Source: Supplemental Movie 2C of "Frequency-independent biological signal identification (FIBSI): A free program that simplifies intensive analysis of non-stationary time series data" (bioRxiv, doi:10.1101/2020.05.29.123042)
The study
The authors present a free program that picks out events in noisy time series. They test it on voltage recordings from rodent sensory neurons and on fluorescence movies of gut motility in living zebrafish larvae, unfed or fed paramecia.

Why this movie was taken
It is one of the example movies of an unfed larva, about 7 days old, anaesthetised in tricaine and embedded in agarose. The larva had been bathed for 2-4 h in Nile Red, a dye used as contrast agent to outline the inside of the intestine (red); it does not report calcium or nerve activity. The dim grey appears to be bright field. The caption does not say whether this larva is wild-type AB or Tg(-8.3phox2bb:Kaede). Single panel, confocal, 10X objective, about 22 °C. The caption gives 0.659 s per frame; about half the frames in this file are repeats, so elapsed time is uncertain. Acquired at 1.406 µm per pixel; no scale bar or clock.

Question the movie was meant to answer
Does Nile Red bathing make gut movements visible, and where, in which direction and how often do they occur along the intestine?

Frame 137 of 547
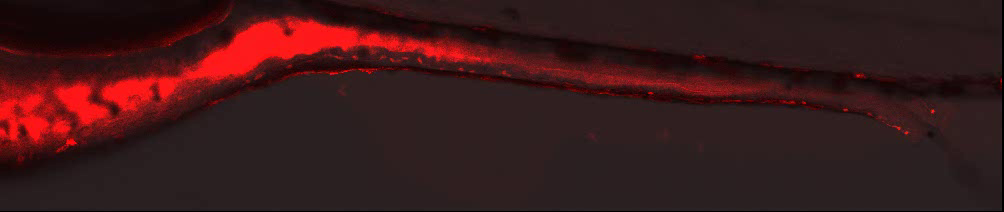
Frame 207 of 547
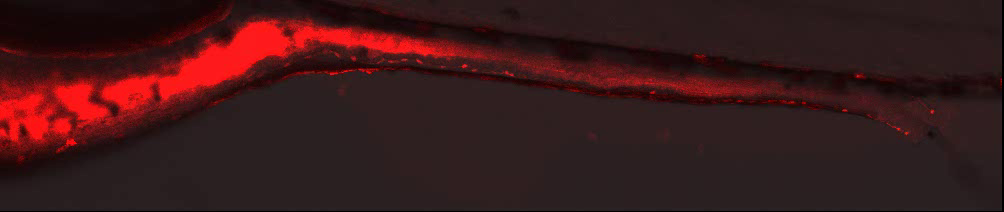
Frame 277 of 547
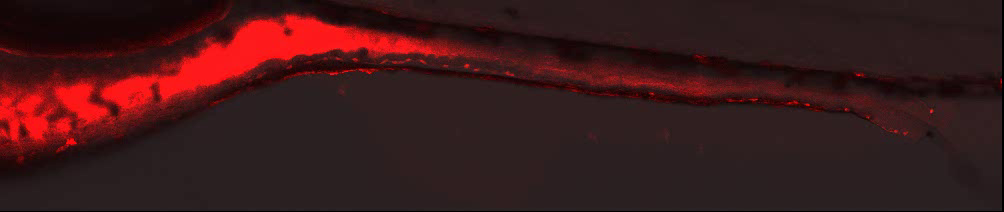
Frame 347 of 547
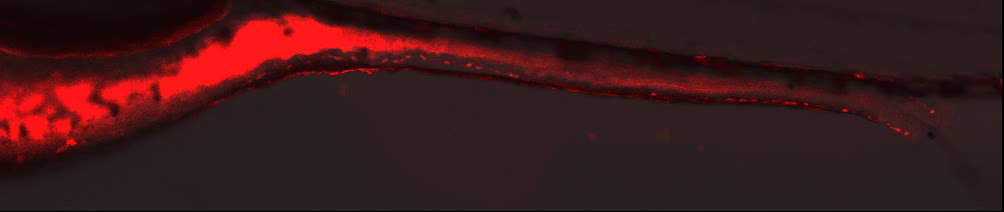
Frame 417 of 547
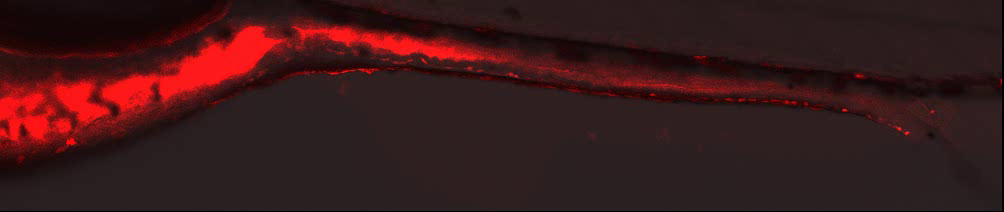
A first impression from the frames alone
Bulb contractions fade and recover without losing their rhythm. Seen: thinning of the mid-bulb continues at intervals while its depth falls to a faint narrowing, then returns to near emptying from about frame 427. Established: slow electrical waves in gut muscle can occur without strong contraction, because calcium entry must pass a threshold. Inference: timing and force are separately controlled here. A slow neural or chemical modulation, or a motor-complex-like cycle, could set the gain. One fade and recovery cannot show that it is cyclic, and tricaine may contribute.

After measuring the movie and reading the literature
Gut-bulb squeezes fade and partly return
In this one unfed zebrafish larva the squeezes running up the front of the gut became very shallow for two to three and a half minutes and then partly returned; a slow beat could be followed through the fade at one stretch of the bulb, but in most places the beats were too few or too uneven to prove it.

What speaks against the first reader's title comes first. The claim that the bulb's contractions keep their rhythm through the fade needs faint waves that are more regular than chance along the bulb. In 13 fixed segments, 7 had enough dips to test and 1 of 7 passed. Evenly spaced dips are therefore established at one stretch of mid-bulb, not for the whole bulb. An earlier test on segments I had chosen after seeing the kymograph was more favourable and should be discounted.

The fade itself is real. The bulb is squeezed by waves that start near its rear and run forward. These are deep for about 90 s. At x180-225 all five early dips close 39-76% of the lumen; the next seven close only 3-10%; later ones reach 31, 13 and 12%. The shallow period lasts two to three and a half minutes depending on place. Background, position and sharpness of static folds do not follow it.

It is not the whole bulb. Three strong rear contractions, about 66 s apart, span the fade and travel backward. The near-emptying around frames 400-425 is one of these; the forward waves return gradually and partly.

As to timing, the source period is 26.7 frames (17.6 s) before and 26.9 after, and five faded dips sit near that grid, but the test is borderline (p=0.05) and fails further forward. Mid-bulb pace slows from 22 to 27 s and then 25 s.

Other larvae are mixed. In 2B and 2E (2 of 4) the beat is steady, 20 of 21 and 18 of 18 intervals within 13-19 s, while detection strength varies more than tenfold. In fed larva 2D, the only other fade and return, one bulb segment shows no beat for 98 s, although 3% dips would have been found in 60 of 60 trials. 2A is uneven and does not fade.

The reading I favour, at about 0.45, is that a rear pacemaker keeps time while depth and forward reach vary. Waves that simply fail to start or spread are a serious rival. Only lumen shape is seen: slow waves, neural or chemical gain, a motor complex and tricaine are all untested, and one fade cannot show a cycle.

The nearest opened paper, PMC8821699, already describes weak regular gut movements with little muscle calcium in larval zebrafish, and PMC7494877 describes amplitude change with dropped waves. The source paper plots traces of varying depth but the passages read do not discuss them. What is left is a modest example in one larva.

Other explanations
1. Many waves fail to start or to travel forward (dropout), so beat and depth fall together. For: too few dips in 6 of 13 segments, silence in 2D, different counts in neighbouring segments. Against: regular dips at x120-140. About 0.25.

2. Imperfect coupling of oscillators along the bulb, with waves slipping. For: source about 27 frames against 34-42 at mid-bulb. Against: no repeating waxing and waning, fade on both sides of the step. About 0.15; may coexist with the others. Not tested by modelling.

3. Settling after mounting, light or tricaine. For: the deepest bulb contractions come in the first 45-60 s in 2B and 2C, and early (then again at the end) in 2D. Against: return in 2C and 2D, growth in 2A, 2E growing then fading. About 0.1 as the main cause; larger as a contributor to the early decline.

4. Motor-complex-like cycle, or filling of the lumen: neither testable in one 6-min movie. About 0.03 together.

5. Focus drift, bleaching, saturation: about 0.02.

6. Faint dips as noise: unlikely for those at z over 8, open for the weakest.

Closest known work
Nearest: PMC8821699 (opened), larval zebrafish gut calcium imaging. Same: weak regular movements (1.7 cycles/min at 7 dpf) with weak or undetected muscle calcium, attributed to possible slow waves, distinct from strong, slower events. Differs: distal intestine, caudal travel. Left as new: only the minutes-long fade and partial return of forward bulb waves in an example larva while rear contractions stay strong.

PMC7494877 (opened): contraction amplitude waxes and wanes where coupled oscillators drop waves. Differs: repeated beats, not a larval fish bulb.

PMC4121177 (abstract only): tricaine spares directly evoked muscle contraction; not gut.

PMC11611181 (abstract only): larval GI motility assay; no fade in the abstract.

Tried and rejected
Fixed-segment regularity test: failed in 6 of 7 testable segments, which overturned my earlier wider claim from chosen segments. Strong-phase grid extended to mid-bulb: failed (p=0.65 and 0.53). Single-velocity stacking: only dips at 173, 224, 346 and 391 between frames 170 and 400 passed its surrogate limit. Faded-window spectra disagreed between segments (29.7-58.5 frames). Injection test in 2D at x70-115 was insensitive (3% recovered in 3/60), so silence there is not evidence. 2D and 2E were decoded at every second frame. One script ran out of memory (rerun as).

